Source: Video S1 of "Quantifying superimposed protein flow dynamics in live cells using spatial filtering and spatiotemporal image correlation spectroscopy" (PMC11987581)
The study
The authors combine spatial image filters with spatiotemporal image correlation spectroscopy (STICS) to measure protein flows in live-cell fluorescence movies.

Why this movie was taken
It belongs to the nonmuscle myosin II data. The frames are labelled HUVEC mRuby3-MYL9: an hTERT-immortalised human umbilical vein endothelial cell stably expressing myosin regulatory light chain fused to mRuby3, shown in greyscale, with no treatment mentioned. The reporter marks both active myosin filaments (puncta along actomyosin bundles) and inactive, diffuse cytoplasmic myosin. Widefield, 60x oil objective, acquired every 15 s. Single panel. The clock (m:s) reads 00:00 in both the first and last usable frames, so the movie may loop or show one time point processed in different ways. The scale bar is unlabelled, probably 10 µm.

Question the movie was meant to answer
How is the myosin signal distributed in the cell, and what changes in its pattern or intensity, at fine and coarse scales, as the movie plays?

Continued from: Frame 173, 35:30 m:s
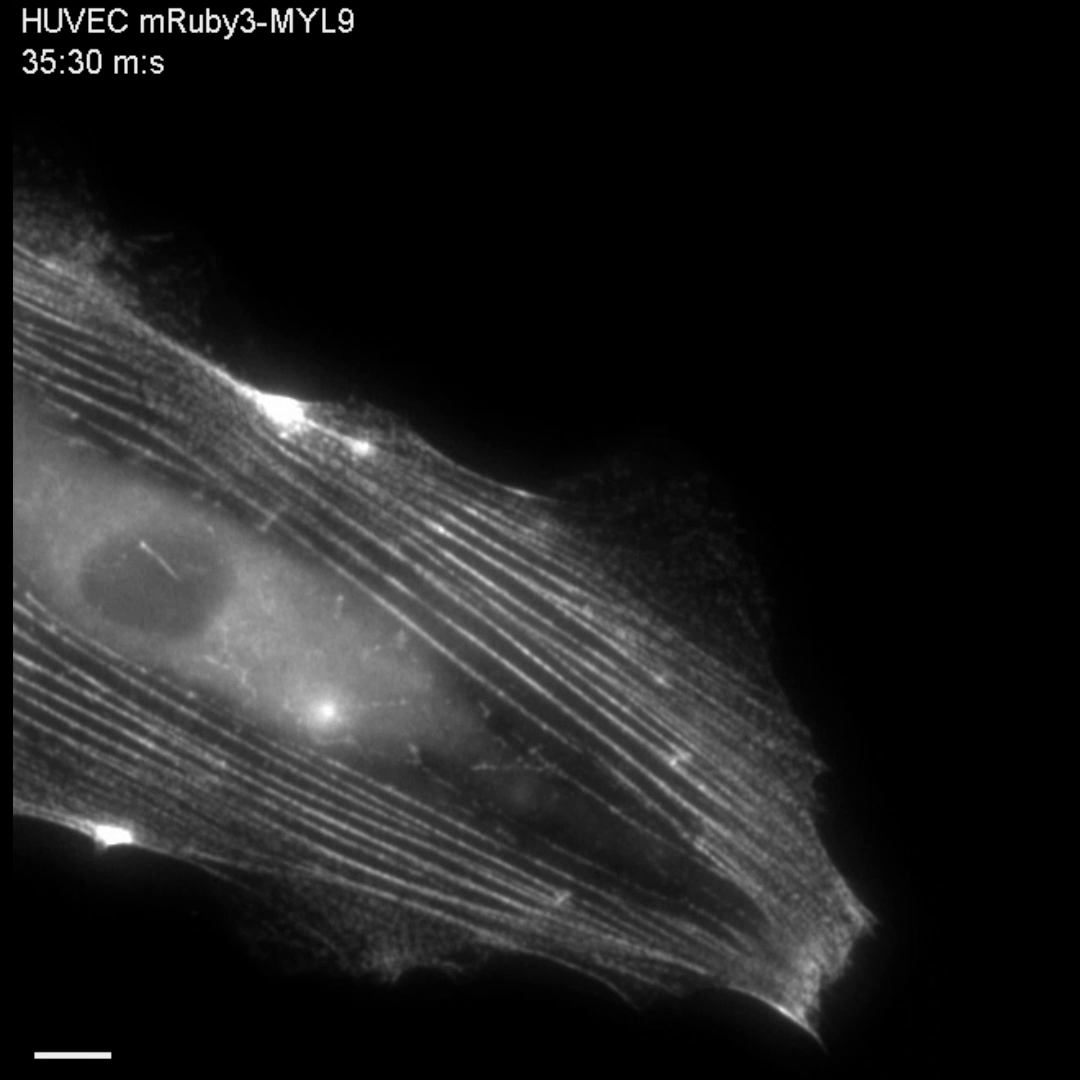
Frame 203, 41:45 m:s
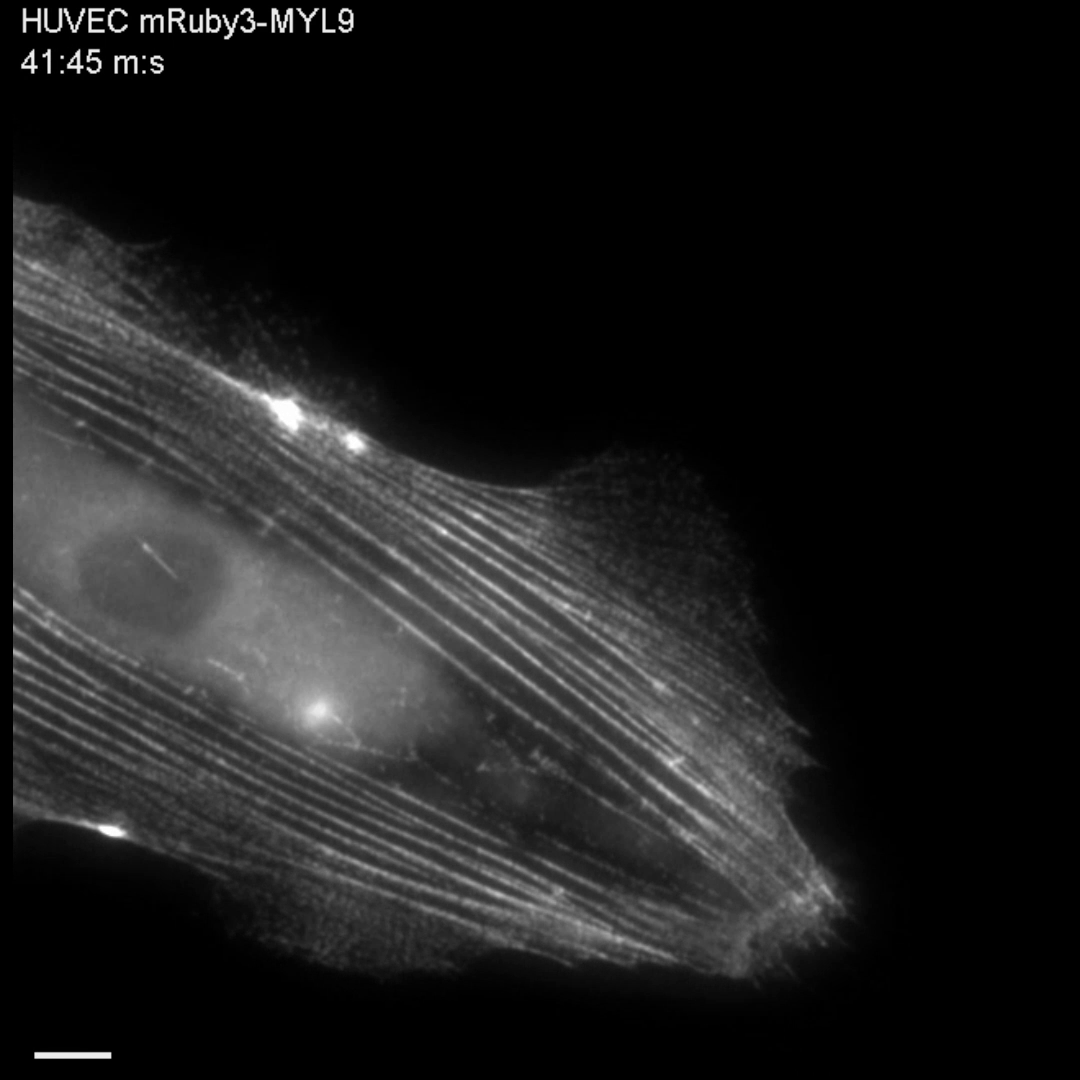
The cell loses the trailing corner that held its tip, and the tip recoils into a blunt, frayed end. The corner's MYL9-rich concave edge shortens from 35:30 and collapses by about 38:30, as expected if an adhesion yields under actomyosin tension. The other corner then draws back more slowly. Fine spikes fringe the blunt end by 41:45, probably retraction fibres, though small new protrusions are possible.

The tipward lamella on the upper flank fills with puncta, some in fine rows, and a deepening notch separates it from the tip. This suggests that myosin is again assembling behind a slowing edge. Farther rearward, the myosin-filled ruffle is drawn in and its signal gathers into a compact focus, while a sparse, speckled lamella spreads outside the bright edge band. The lower-flank lamella becomes smoother and more evenly punctate, and the neighbouring cluster shrinks.

The central stress fibres outlast the tip's recoil, so that corner was not their essential anchor. Several short strands over the perinuclear haze fade, but the one over the nucleus persists.

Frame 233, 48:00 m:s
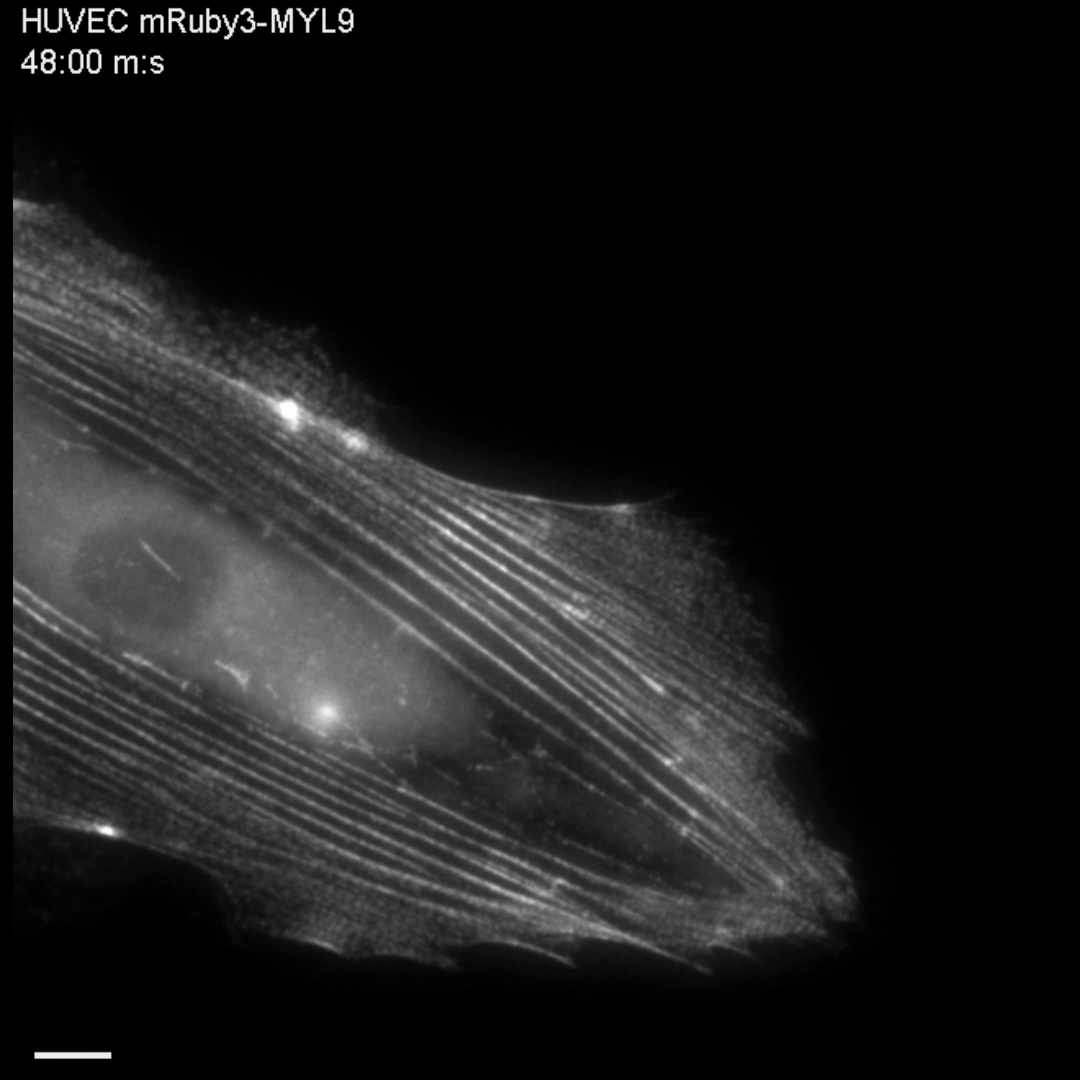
The cell re-spreads its tip after the recoil, while myosin turns its broader flank lamellae into contractile edges. From about 42:15 a thin, myosin-poor lamella grows among the spikes. By 48:00 it is a rounded, puncta-filled pad that also partly fills the notch on the upper side. Actin polymerisation probably drives this regrowth, perhaps along retraction fibres that still mark old adhesions.

The upper tipward lamella draws in at its rear. Its bulge flattens from 43:45, and MYL9 lines a long, concave edge ending at one point, while puncta inside form finer rows. The lower flank becomes scalloped out to the tip, with MYL9-lined arcs between points, as expected if tension bows the membrane between separate adhesions.

At the rear of that flank the change runs the other way: the bright edge cluster fades, and from about 45:30 a faint, myosin-poor lamella spreads outside it. The upper edge foci likewise dim as the lamella outside them becomes denser. Protrusion thus resumes at both former contractile sites, possibly as myosin disperses. The central stress fibres persist, and short perinuclear strands sharpen again, so their earlier fading was not lasting loss.

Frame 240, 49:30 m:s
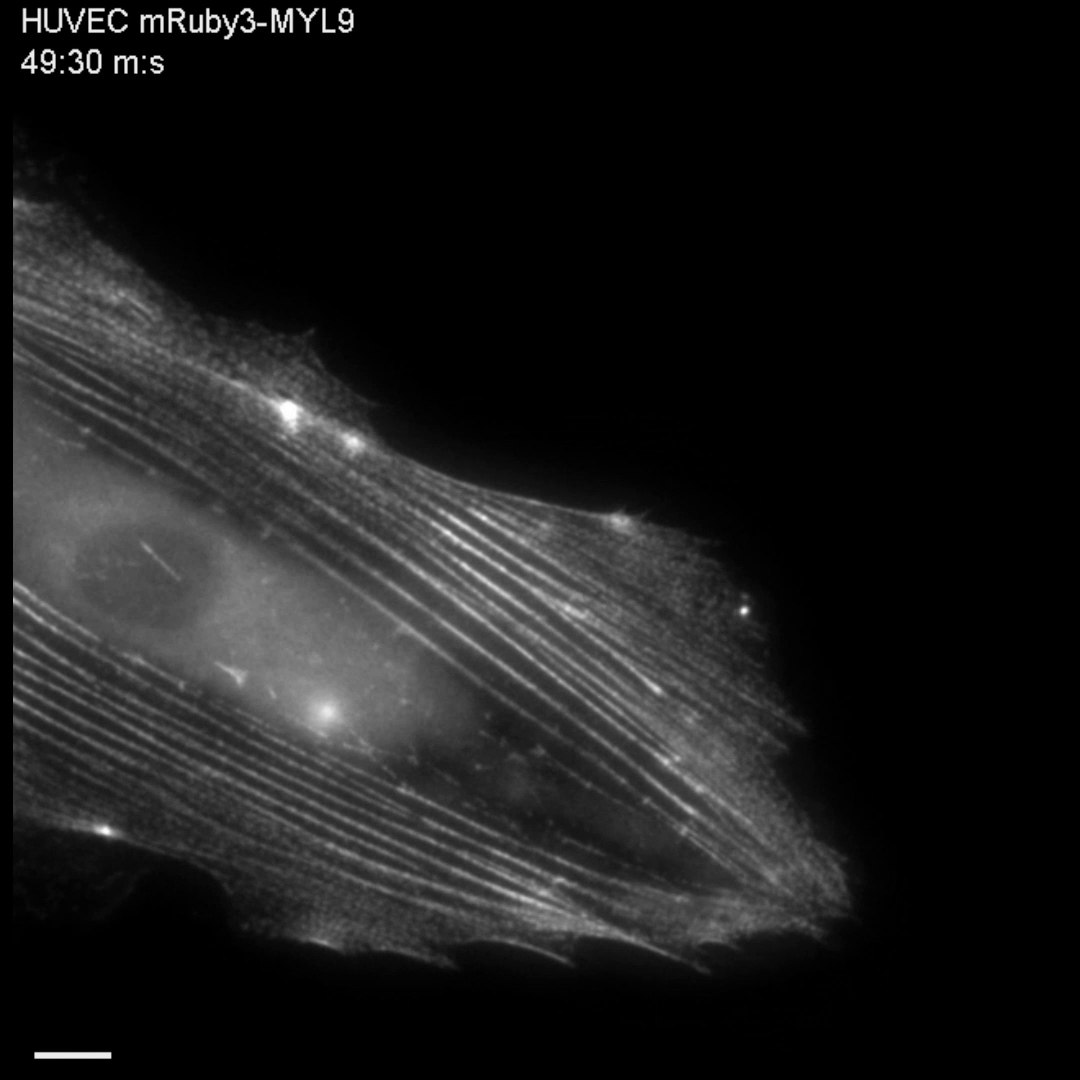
The cell gives up the last corner of its upper tipward lamella, where the long concave edge was anchored. The tail beyond that corner shortens, the corner draws inward, and the edge flattens as its MYL9 gathers into a brighter, broader focus. This fits an adhesion slipping or releasing under actomyosin load, much as at the old fan, though bunched membrane would also brighten the spot. The tip pad stops expanding and draws back slightly, so its re-spreading was brief. The speckled lamella outside the upper edge foci becomes more scalloped between small spikes, perhaps as myosin tension reaches it too, while the new myosin-poor lamella at the rear of the lower flank is still spreading.

A very bright spot appears abruptly near the tipward lamella's outer margin at 48:30, first blurred, then sharp and displaced to the edge. This is too sudden for ordinary filament assembly and is more likely a vesicle or fluorescent particle coming into focus than a new contractile site.

The central stress fibres and perinuclear pool barely change over these 90 s, so remodelling stays peripheral.

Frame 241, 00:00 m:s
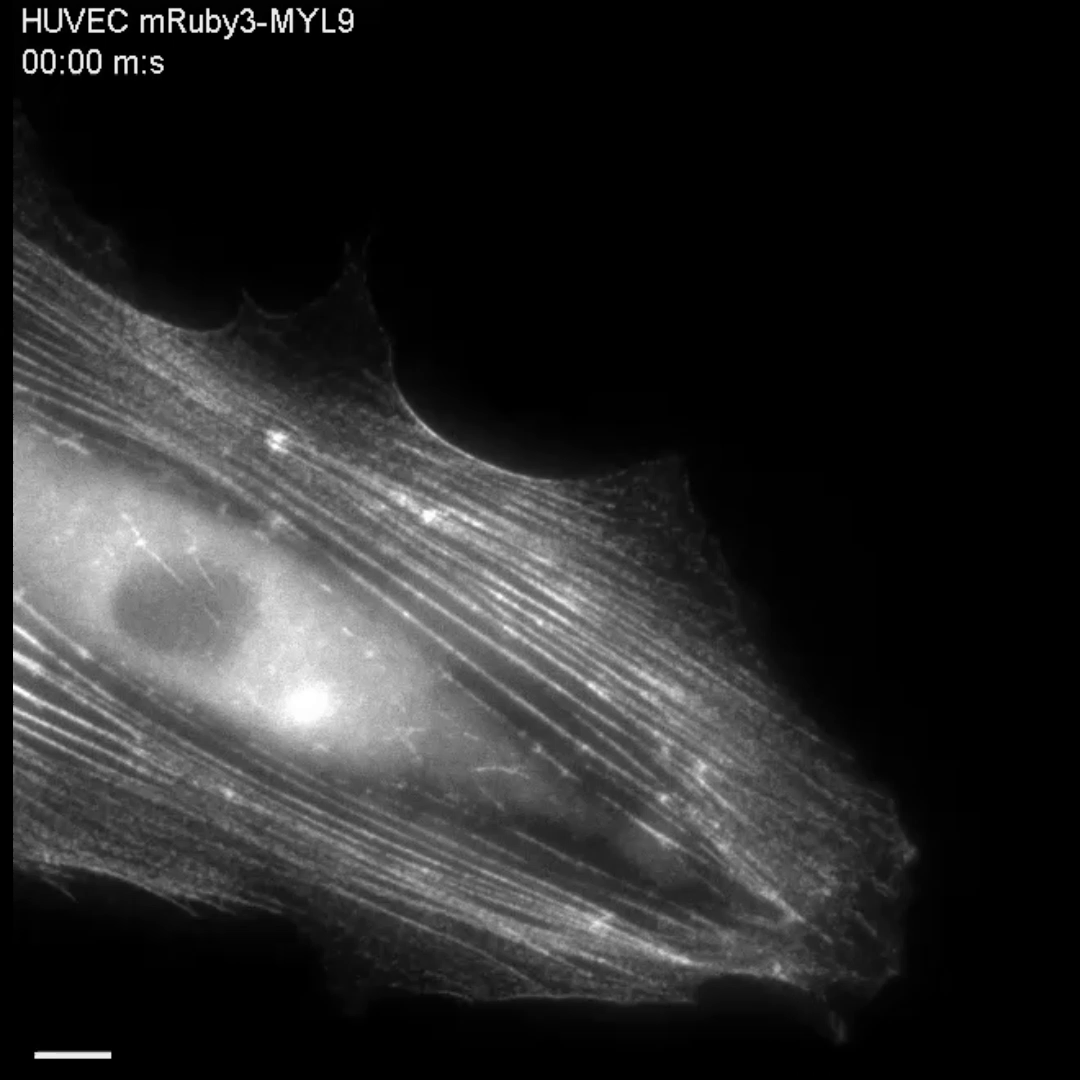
The cell has not sprung back to an earlier shape: the clock has reset to 00:00 and the movie is replaying its start, so the useful reading is the net change over 49:30. In that time the cell lost its large side corners, pulled its tip inward and rebuilt its margins, with MYL9 concentrated in compact edge foci.

The two stress-fibre arrays also closed in on each other. Taking the bar as 10 µm, the lower bundles moved roughly 3–4.5 µm toward the cell axis, almost steadily, and upper bundles toward the tip moved up to about 3 µm the opposite way. Opposed motion cannot be stage drift. On the upper side some neighbours merged, leaving fewer, straighter bundles. In other cells, actomyosin arcs fuse laterally as they flow inward (PMC4714978); these bundles may be doing something similar.

The perinuclear haze fell by about 43% and the whole cell's signal by about a third, a smooth decline that suggests bleaching, yet bundle contrast did not fall. Diffuse myosin may have moved into filaments, or the cell body may have thinned, but this is not proof of assembly. The nucleus ended about 2–4 µm farther rearward, better separated from the perinuclear spot, which lies about 3 µm tipward of its start and looks more compact, partly because it was saturated at first.

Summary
This endothelial cell carries persistent myosin II stress fibres that slowly close in on its axis while its margins alternate between protrusion and contraction. By 06:00 the side lamellae have retracted, MYL9 brightens along their edges, and the tip has advanced. A myosin-poor fan grows from the upper shoulder by 11:00, fills with MYL9 puncta and fine bundles by 18:30, then narrows to one point by 22:30. Meanwhile a myosin pulse travels tipward along the rear lower flank (about 16:30–19:00), and a bright MYL9 patch then builds there. New lamellae bulge from the flanks by 30:15. The tip narrows, loses a trailing corner by about 38:30, recoils, briefly re-spreads by 48:00 and starts drawing back by 49:30. The clock then resets and the movie replays.

The likely sequence is that actin polymerisation extends an edge, myosin assembles or flows in behind it, and tension bows the margin between adhesions until some slip. It is not obligatory: the lower-flank rim clear by 26:30 was lost by 35:30. Actin and adhesions are unlabelled, so those steps are inferred.

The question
The movie answers this partly. At fine scale, MYL9 lies in puncta along parallel bundles, sparsely in young lamellae, and in edge arcs and foci. At coarse scale, a bright perinuclear haze surrounds the dark nucleus (00:00), and broad brightenings form, move and fade along the margins. The two scales can behave differently: the pulse on the rear lower flank advances about 5 µm/min (unlabelled bar taken as 10 µm), while the puncta beneath it do not move tipward. Over 49:30 the haze falls by about 43% without loss of bundle contrast.

The movie cannot separate filaments from unassembled myosin, or assembly from thickening or focus, and bleaching probably explains much of the dimming. This is an unfiltered series played twice; the second pass outlines the rear lower flank from about 10:15 to 25:00, the region of that pulse. Full flow maps need STICS.

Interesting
1. A myosin pulse travels along the rear lower flank through nearly stationary texture, and a bright patch builds ahead of its path before the margin retracts. Myosin may assemble in sequence rather than be carried. I am confident of the pulse, less so that it causes the patch. Image a RhoA sensor with MYL9, follow single filaments by TIRF, and inhibit ROCK.

2. Myosin enters lamellae after they spread, and concave edges often follow (fan, 11:00–22:30; upper tipward lamella, about 25:00–48:00). Myosin arrival may end protrusion, or simply follow stalling. The order is fairly certain, the cause is not. Image actin, paxillin and MYL9 together, and recruit a RhoA activator locally by optogenetics.

3. The two stress-fibre arrays converge by several micrometres, some upper bundles merge, and the nucleus drifts rearward while the perinuclear spot ends tipward. Opposed motion excludes stage drift for the arrays. Narrowing of the cell, lateral bundle fusion or adhesion sliding could drive it, and it may squeeze the nucleus along the axis. Confidence is high for convergence, low for the link to the nucleus. Label adhesions, nucleus and centrosome, cut one array by laser, and perturb LINC complexes.

